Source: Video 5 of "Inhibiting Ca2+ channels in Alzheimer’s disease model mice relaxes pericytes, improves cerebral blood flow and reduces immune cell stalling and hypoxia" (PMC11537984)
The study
The authors image blood vessels in the cortex of living mice, healthy or Alzheimer's model, to ask how calcium in the contractile cells on vessel walls (smooth muscle cells on arterioles, pericytes on capillaries) relates to vessel diameter and blood flow.

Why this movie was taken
The same small laser injury was made beside vessels at different positions in the vascular tree. This movie covers a penetrating arteriole with smooth muscle cells and a 2nd branch order capillary with a pericyte, in the barrel cortex of an anaesthetised wild-type NG2-CreERT2-GCaMP5G mouse. Smooth muscle cells and pericytes express GCaMP5G (green, brighter when calcium rises) and tdTomato (red); overlap looks yellow. The red filling the vessels is probably Texas Red dye in the blood. Two-photon imaging; for injury the laser was focused on a spot of about 7 µm², about 15–20 µm from the vessel. A text card opens the movie; a clock in seconds is printed on image frames (28.5 s in the last usable one). Its zero point relative to injury is unsure. Scale bar 10 µm.

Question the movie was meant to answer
What, if anything, happens to calcium in these wall cells and to vessel width around a nearby laser injury?

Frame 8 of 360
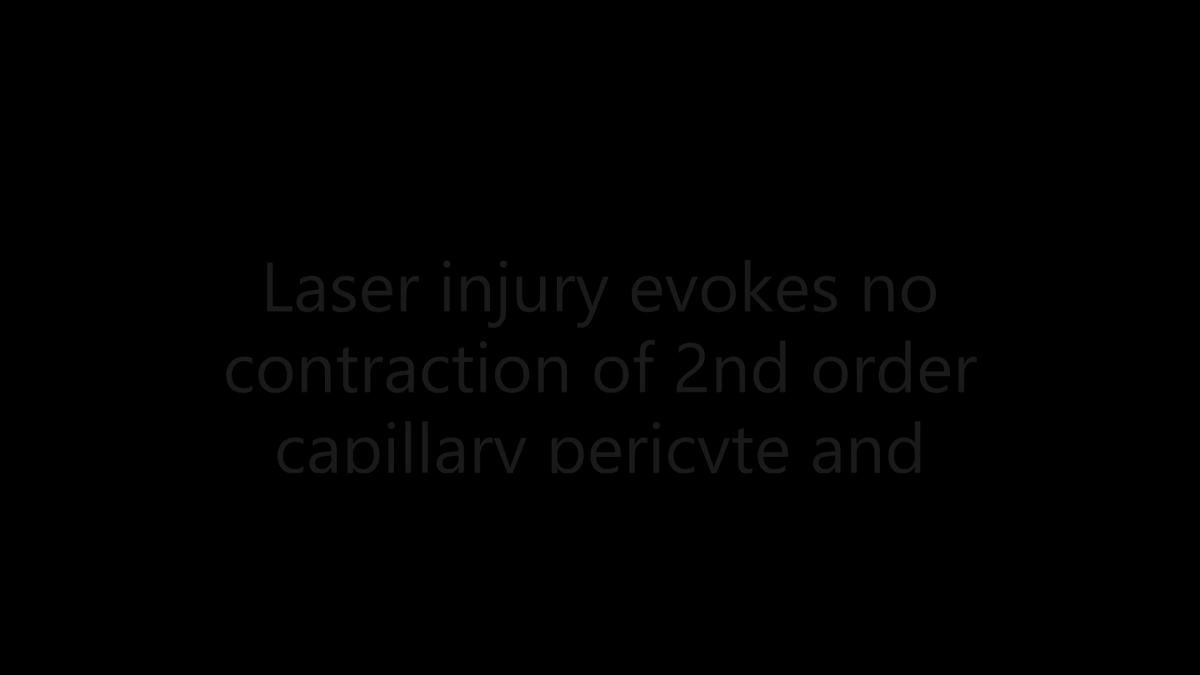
Blood reaches the deep layers of barrel cortex through penetrating arterioles, which are wrapped by ring-like smooth muscle cells, and then enters capillaries, where pericytes extend processes along and around the tube. In both cell types, calcium entering through voltage-gated channels or released from stores can activate myosin through calmodulin and myosin light-chain kinase, narrowing the lumen; falling calcium permits relaxation. Smooth muscle usually holds a resting tone this way, while how strongly a pericyte contracts depends on its branch order.

Here GCaMP5G should report calcium in these wall cells, tdTomato should mark where the cells are, and the dye probably filling the plasma should outline the lumen. A laser burn 15–20 µm away would release ATP, potassium and other signals from damaged cells, so the test is whether these raise wall-cell calcium and whether the vessel narrows in response.

No tissue is visible yet, so resting calcium and diameter are unknown. The frame carries only the authors' fading title, which says that injury evokes no contraction of the second-order capillary pericyte and is cut off before the other vessel is named. That is their conclusion, to be checked against the images; absence of contraction would not by itself mean absence of a calcium change.

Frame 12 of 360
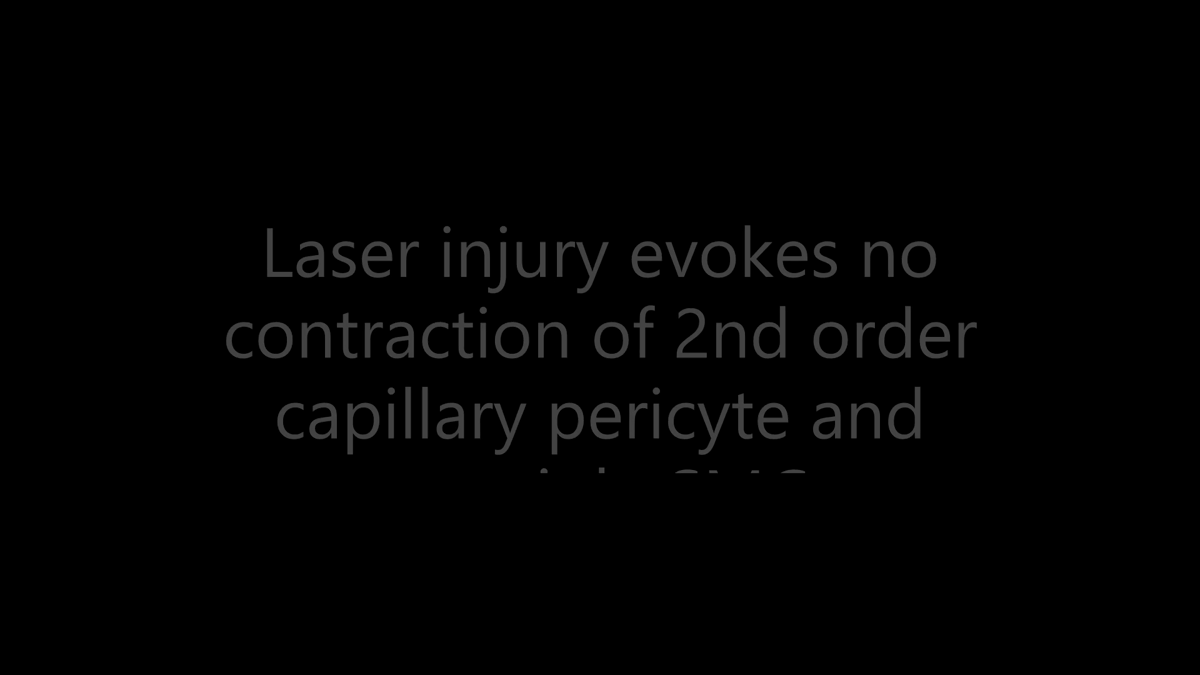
No vessel or wall cell is visible yet, so resting calcium, lumen width and any response to injury remain unknown. The title card is still coming into view, and its partly revealed last line seems to read "SMC". The authors' claim of no contraction therefore probably covers the smooth muscle of the penetrating arteriole as well as the second-order pericyte.

No contraction does not mean no response: the cells could ignore the injury, or they could relax and let the vessel widen. Arteriolar smooth muscle is known from other work to be strongly contractile, so its failure to constrict could not easily be put down to weak machinery. The injury signal might be too weak at that wall, lack suitable receptors there, or be outweighed by dilating signals such as potassium. These are guesses. GCaMP5G and lumen width together should separate them: flat calcium with steady width would mean no response, falling calcium with widening would mean relaxation, and rising calcium without narrowing would mean uncoupled contraction.

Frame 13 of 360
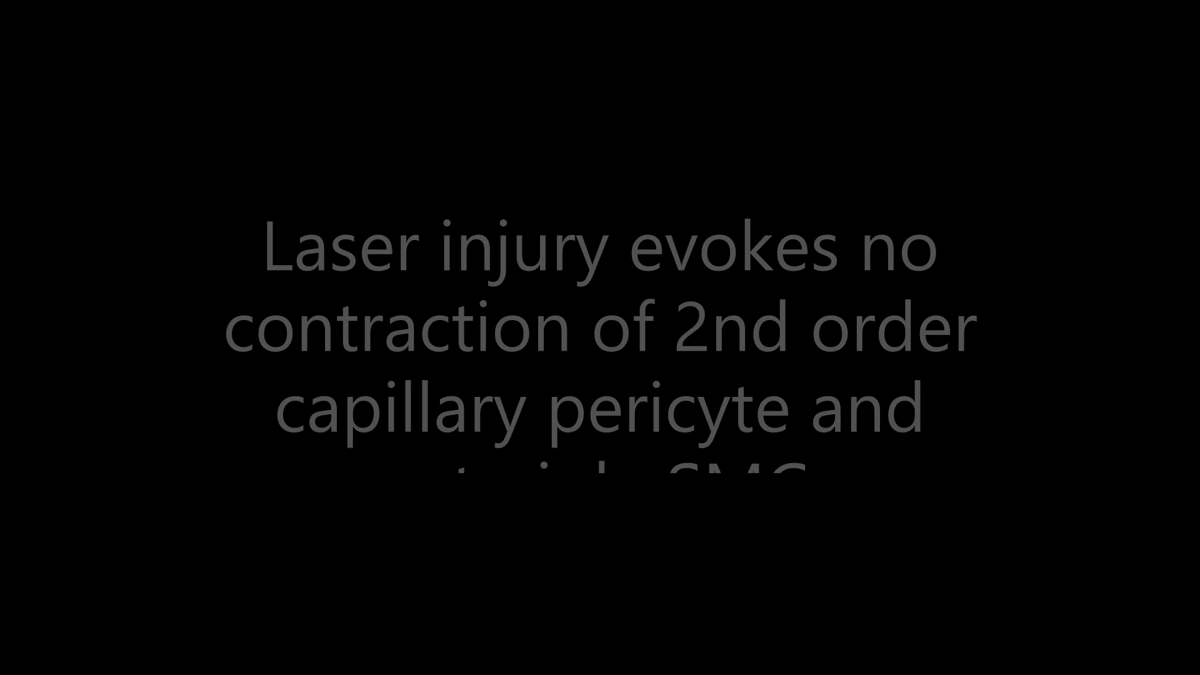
The smooth muscle cells and the pericyte are still out of view, so this interval tells us nothing about their calcium, their tone or the injury. Only the title card has changed, brightening slightly, and the letter tops in its clipped last line fit "arteriole SMC". That strengthens the earlier reading that the authors' claim of no contraction covers both cell types.

When tissue appears, a fair test will need a baseline from before the burn, because smooth muscle calcium and arteriole width often fluctuate spontaneously over seconds in living cortex. A brief GCaMP5G change or a small shift in lumen width would count as a response only if it exceeded that resting variation and followed the injury.

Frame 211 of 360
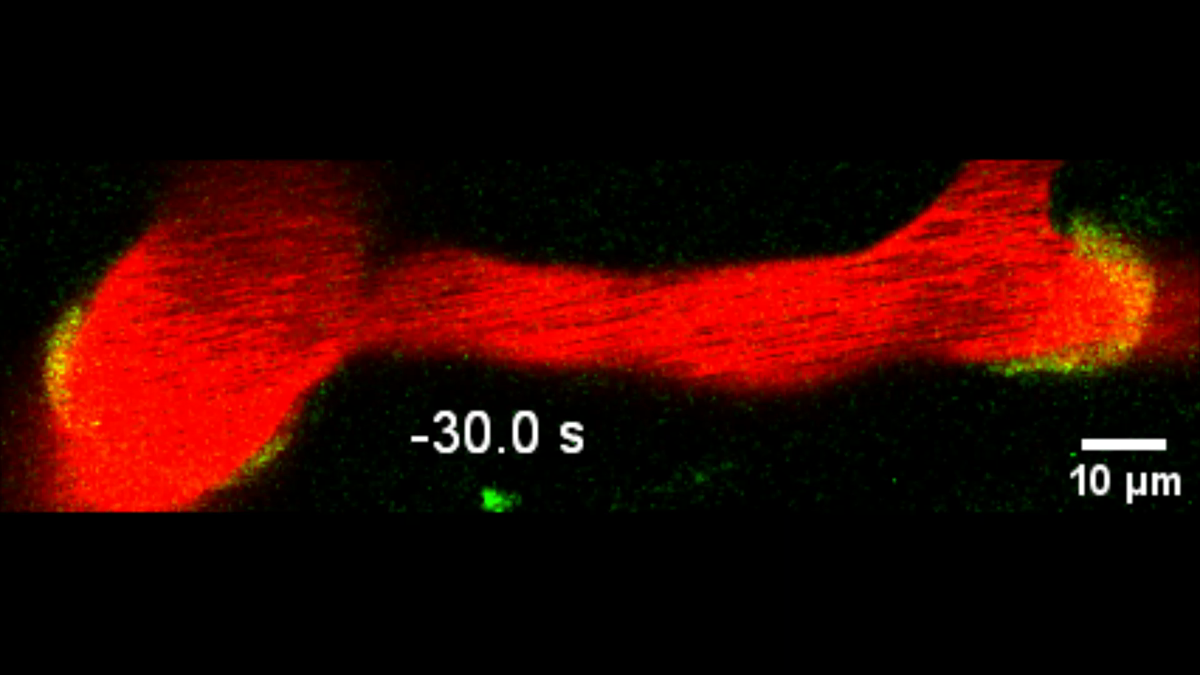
The blood vessels are now in view, perfused and apparently at rest, at a clock reading of −30.0 s. This is probably the pre-injury baseline if zero marks the burn. The broad vessel is probably the penetrating arteriole, about twice as wide as its branch, with smooth muscle showing as thin GCaMP5G-positive patches at its margins. The branch runs to a fork, where a probable pericyte cups the wall; the second-order segment likely begins there. Red cells exclude the plasma dye and leave dark streaks, showing that blood is flowing.

Both cell types give visible GCaMP5G signal, consistent with some resting calcium. Brightness also depends on expression, however, so one frame cannot establish tone or compare the cells. The isolated bright spot off the vessels may be part of an NG2-lineage glial cell; it is not evidence of the burn. The completed title confirms that the authors' claim includes arteriole smooth muscle.

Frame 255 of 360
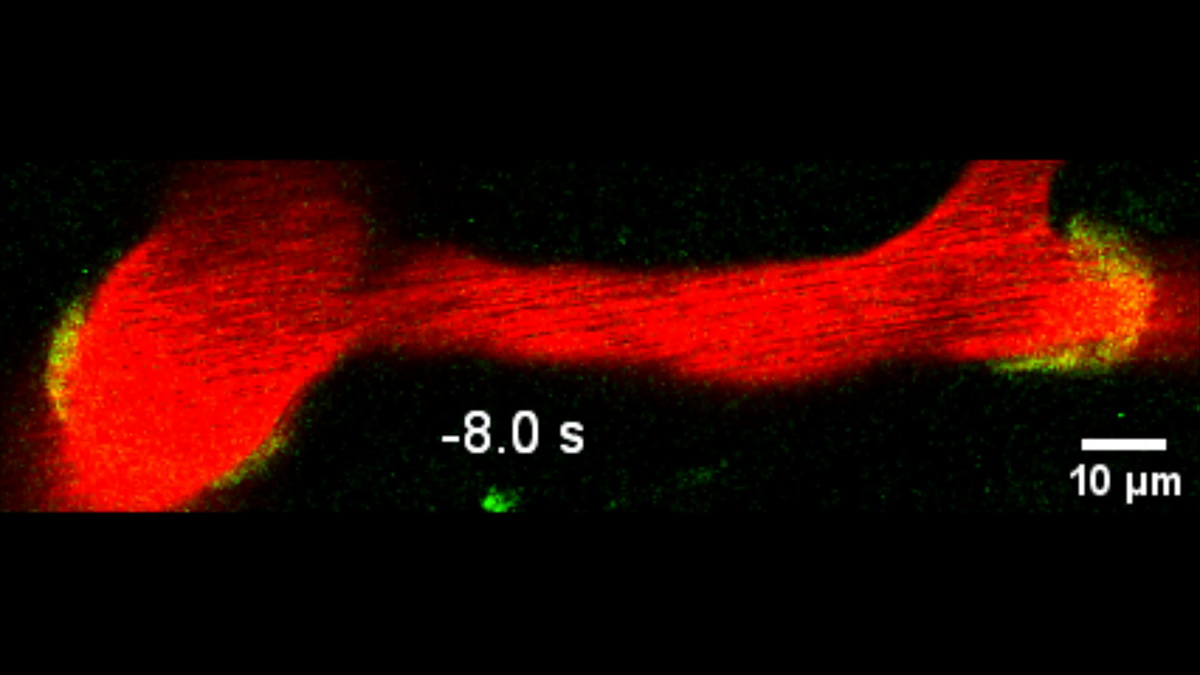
The vessels show resting vasomotion: their walls tighten and relax spontaneously as calcium in the wall cells rises and falls, while the clock runs from −30.0 to −8.0 s. The branch between arteriole and fork starts about 12% wider than its baseline average, narrows to about 8% below it near −23 s, widens again near −20.5 s, narrows near −12 to −10.5 s and regains its width by −8.0 s. The arteriole and fork change in step, but only by a few percent.

GCaMP5G in the arteriole's smooth muscle and in the pericyte moves the opposite way: it is higher around the narrowings and lower when the vessels are wide. The smooth muscle changes tend to lead the branch by about 0.5–1 s. That order fits calcium driving contraction, and other work finds the same inverse relation in arteriole smooth muscle and low-order pericytes, with diameter lagging by about 0.3 s in the latter (PMC8294852). Tissue movement is a weaker explanation, because the off-vessel cell does not follow this rhythm. Red cells keep streaking through the plasma. Any response to the burn must exceed these swings or outlast them.

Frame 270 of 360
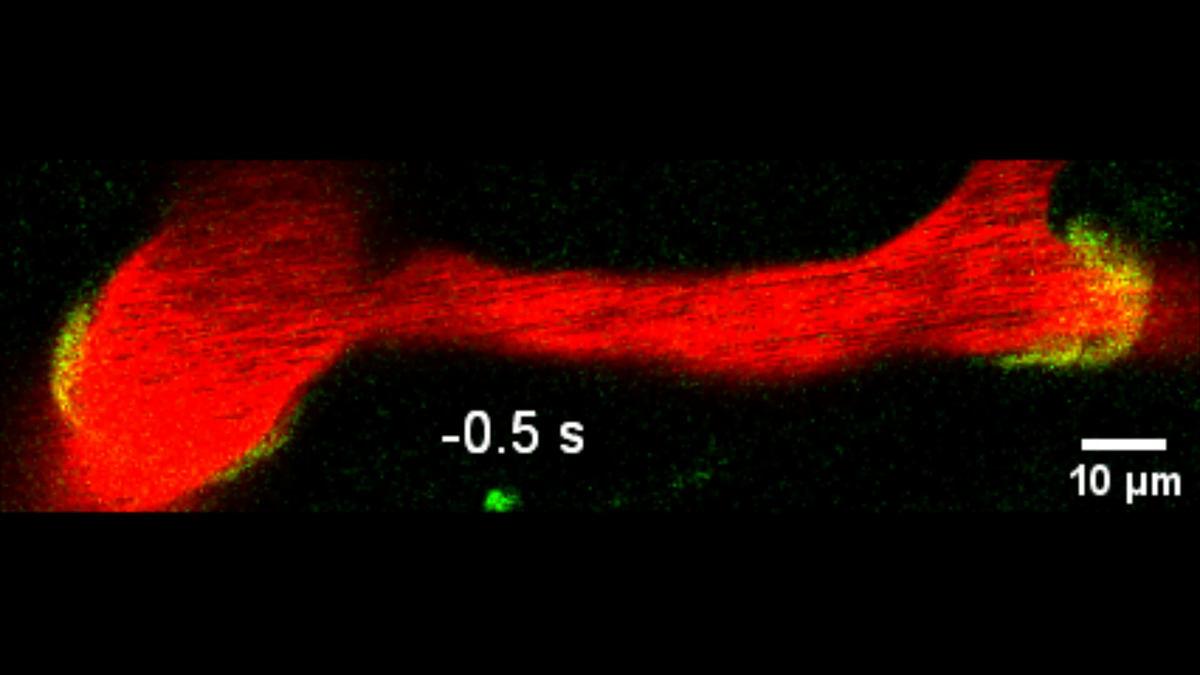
The vessels continue their spontaneous vasomotion to the end of the probable baseline, as the clock runs from −8.0 to −0.5 s. Smooth muscle GCaMP5G rises by roughly 15% around −6 to −5 s, with a smaller rise in the pericyte, and the branch then slims to about 6% below its baseline average near −4.5 s. The signal falls back by −3.5 s as the branch regains its width. A second brief rise near −1.5 s is followed by another slight slimming at −1.0 to −0.5 s. Each step is close to the frame-to-frame noise, but the order repeats that of the earlier cycles, so small calcium-driven changes in tone are the likeliest reading.

The arteriole changes by only about 2%, and red cells still streak through the plasma, so flow continues. No lesion is visible yet. If zero marks the burn, the vessels reach it slightly constricted, with the branch about 4% below average. Comparing later widths with −0.5 s alone would exaggerate a widening, so the whole baseline is the fairer reference.

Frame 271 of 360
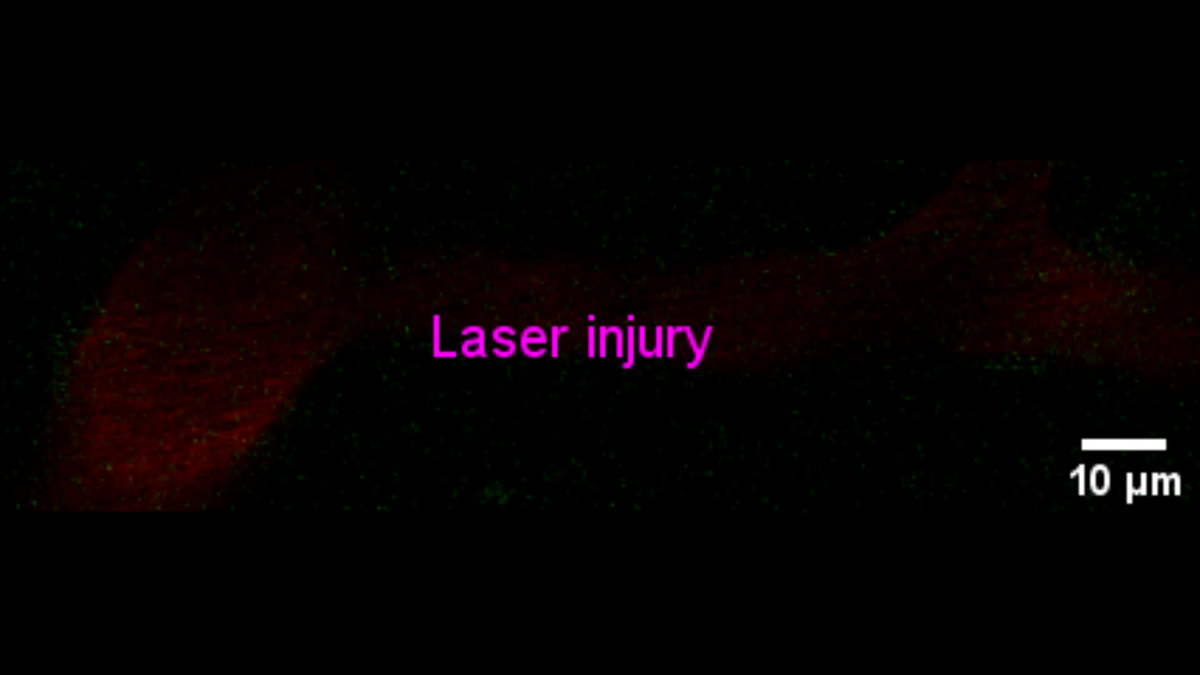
The tissue is now being injured, or has just been, according to the authors' label, which replaces the clock right after −0.5 s. This supports the earlier guess that zero marks the burn and that the preceding 30 s are baseline. Focused laser light probably ruptures cell membranes at the target, spilling ATP, potassium and glutamate. At typical diffusion rates in brain tissue, small molecules would need roughly a second to cross 15–20 µm, so wall cells could start responding within the first few images.

This frame cannot show a response. Plasma dye, smooth muscle, pericyte and the isolated off-vessel cell all dim together, pointing to reduced detection or display during the burn rather than a calcium fall or emptied vessels. The arteriole, branch and fork keep their general outlines, with no obvious collapse or dye leak, but the edges are too faint to measure small changes. No lesion is visible.

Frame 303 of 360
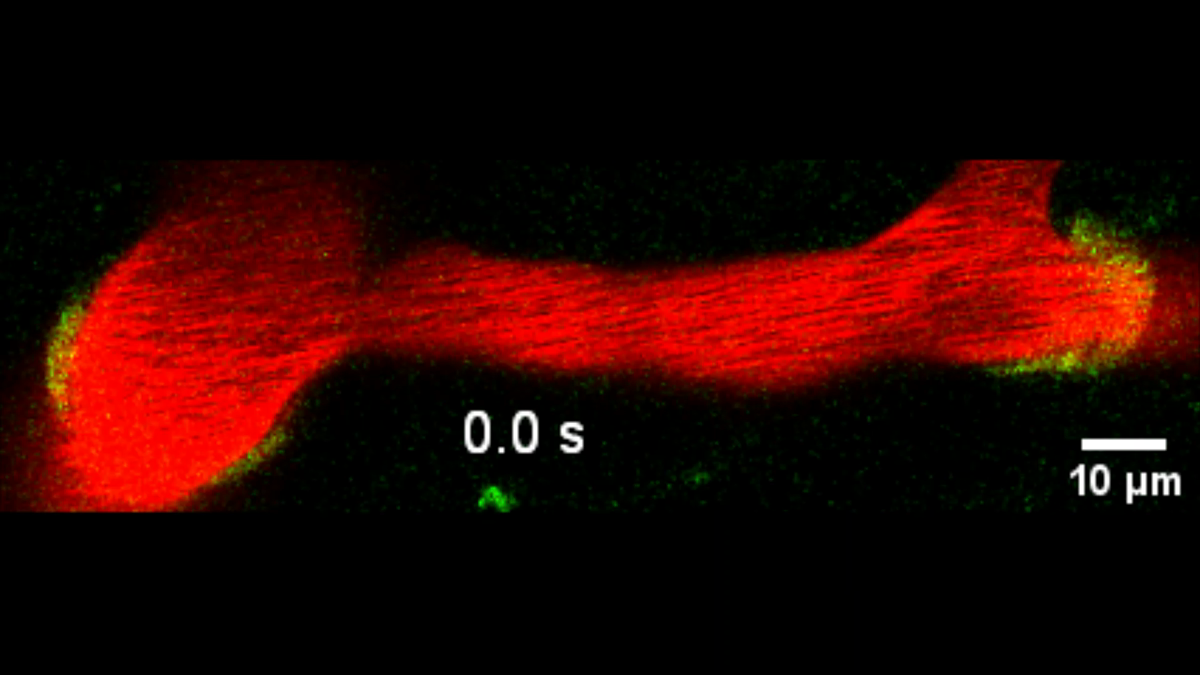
The vessels come through the burn open and perfused, and their first change points toward relaxation. At 0.0 s the branch is about 13% wider than its baseline average, just beyond the widest point of its earlier vasomotion, and nearly a fifth wider than at −0.5 s. The fork is at the top of its resting range; the arteriole has not yet widened. GCaMP5G is about 20–25% lower in both the smooth muscle and the pericyte. This image is slightly dim overall, and the off-vessel cell drops by about 16%, so only part of that fall can be credited to calcium. There is no constriction, dye leakage or calcium surge.

A faint new glow, absent throughout the baseline, has appeared in the tissue at the field's edge, beside the branch and nearer the fork than the arteriole. It lies at least about 12 µm from the branch wall, so it is probably the edge of the burn, perhaps autofluorescent damaged tissue. The pericyte is about 30 µm from it, and the arteriole farther still.

Zero therefore probably marks the first image after injury. A single held picture fills the unclocked gap, whose real length is unknown, so wall cells may already have been relaxing for some time, and a brief calcium transient could have been missed.

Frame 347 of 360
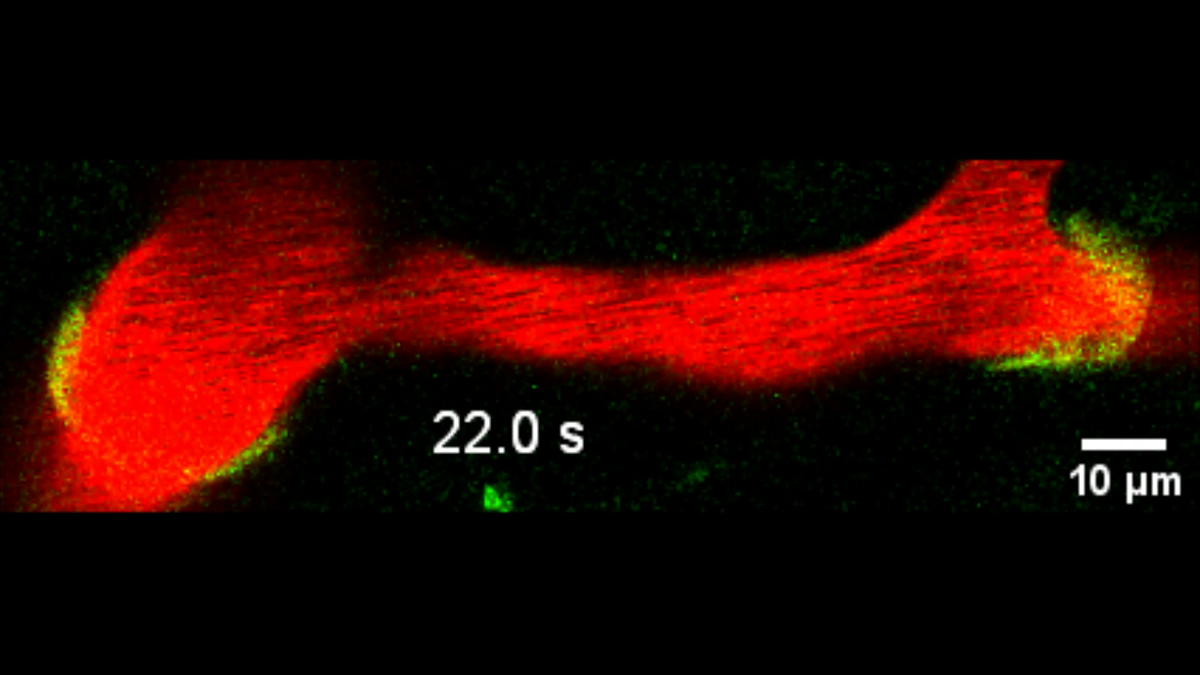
The vessels respond to the burn by dilating as calcium in their wall cells falls, and by 22 s they have largely returned to resting width. The branch widens within seconds to about 30% above its baseline average at 5 s (20–40% at different points), roughly 10.5 to 14.5 µm at its slimmer part. The fork widens by about 11% and the arteriole by about 9%. Widening eases at 8–11 s, rises again near 14 s, then fades between 14.5 and 17 s. This goes well beyond the baseline swings.

GCaMP5G averages about 15–18% below baseline in pericyte and smooth muscle through 14.5 s, with smooth muscle about 25% down at 5 s, and recovers as the vessels narrow. The pericyte's lower process and the outer smooth muscle are pushed outward by about 1 µm and return, so this is real wall movement and not brighter dye. Stretching or a shift in focus may add to the dimming. The off-vessel cell also fades by about 11%, but does not recover, so shared fading cannot explain the reversal.

Falling calcium would relax myosin and open the lumen. Potassium from damaged cells is a plausible trigger: in other work it hyperpolarises capillary endothelium through Kir2.1 and dilates upstream arterioles (PMC6117155). Nothing here identifies the signal. The glow at the probable burn site persists, and red cells keep streaking through. No contraction occurs, but there is a clear response.

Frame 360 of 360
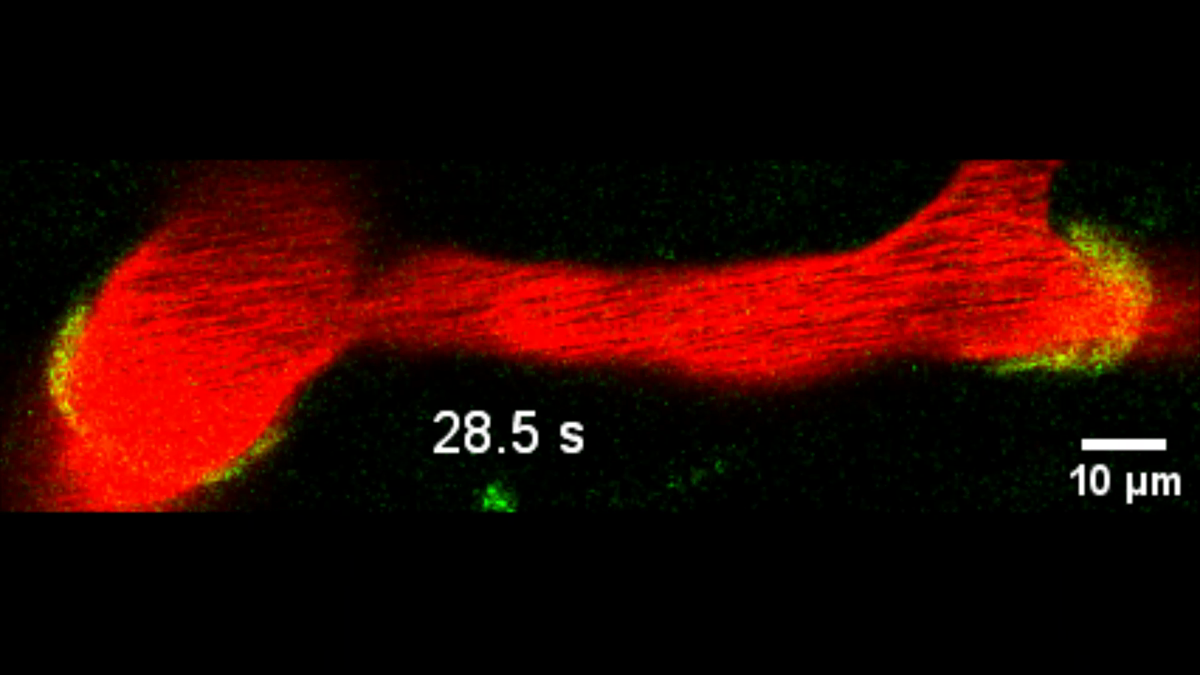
The wall cells regain tone and end the recording with calcium slightly above its earlier level, while the vessels stay open. From 22.0 to about 27 s smooth muscle GCaMP5G averages some 16% above baseline and the pericyte's about 6%. The arteriole sits about 3–4% narrower than its baseline average, and the branch falls from about 6% above average to near its average. This may be a small rebound after the relaxation or one more vasomotion cycle; the arteriole's narrowing barely passes its resting range, so it is not evidence of an injury-driven constriction.

In the last second or so the relation turns again: GCaMP5G drops back to about baseline in both cell types and the branch widens to about 9% above average by 28.5 s. Wall-cell calcium and lumen width thus keep moving in opposite directions, which supports calcium setting tone in these vessels.

Red cells still streak through the plasma, no dye leaks, and the faint glow at the probable burn site remains. The authors' claim of no contraction holds, but the vessels did not ignore the injury: they dilated and recovered. A transient missed during the burn, or a response after 28.5 s, remains possible.

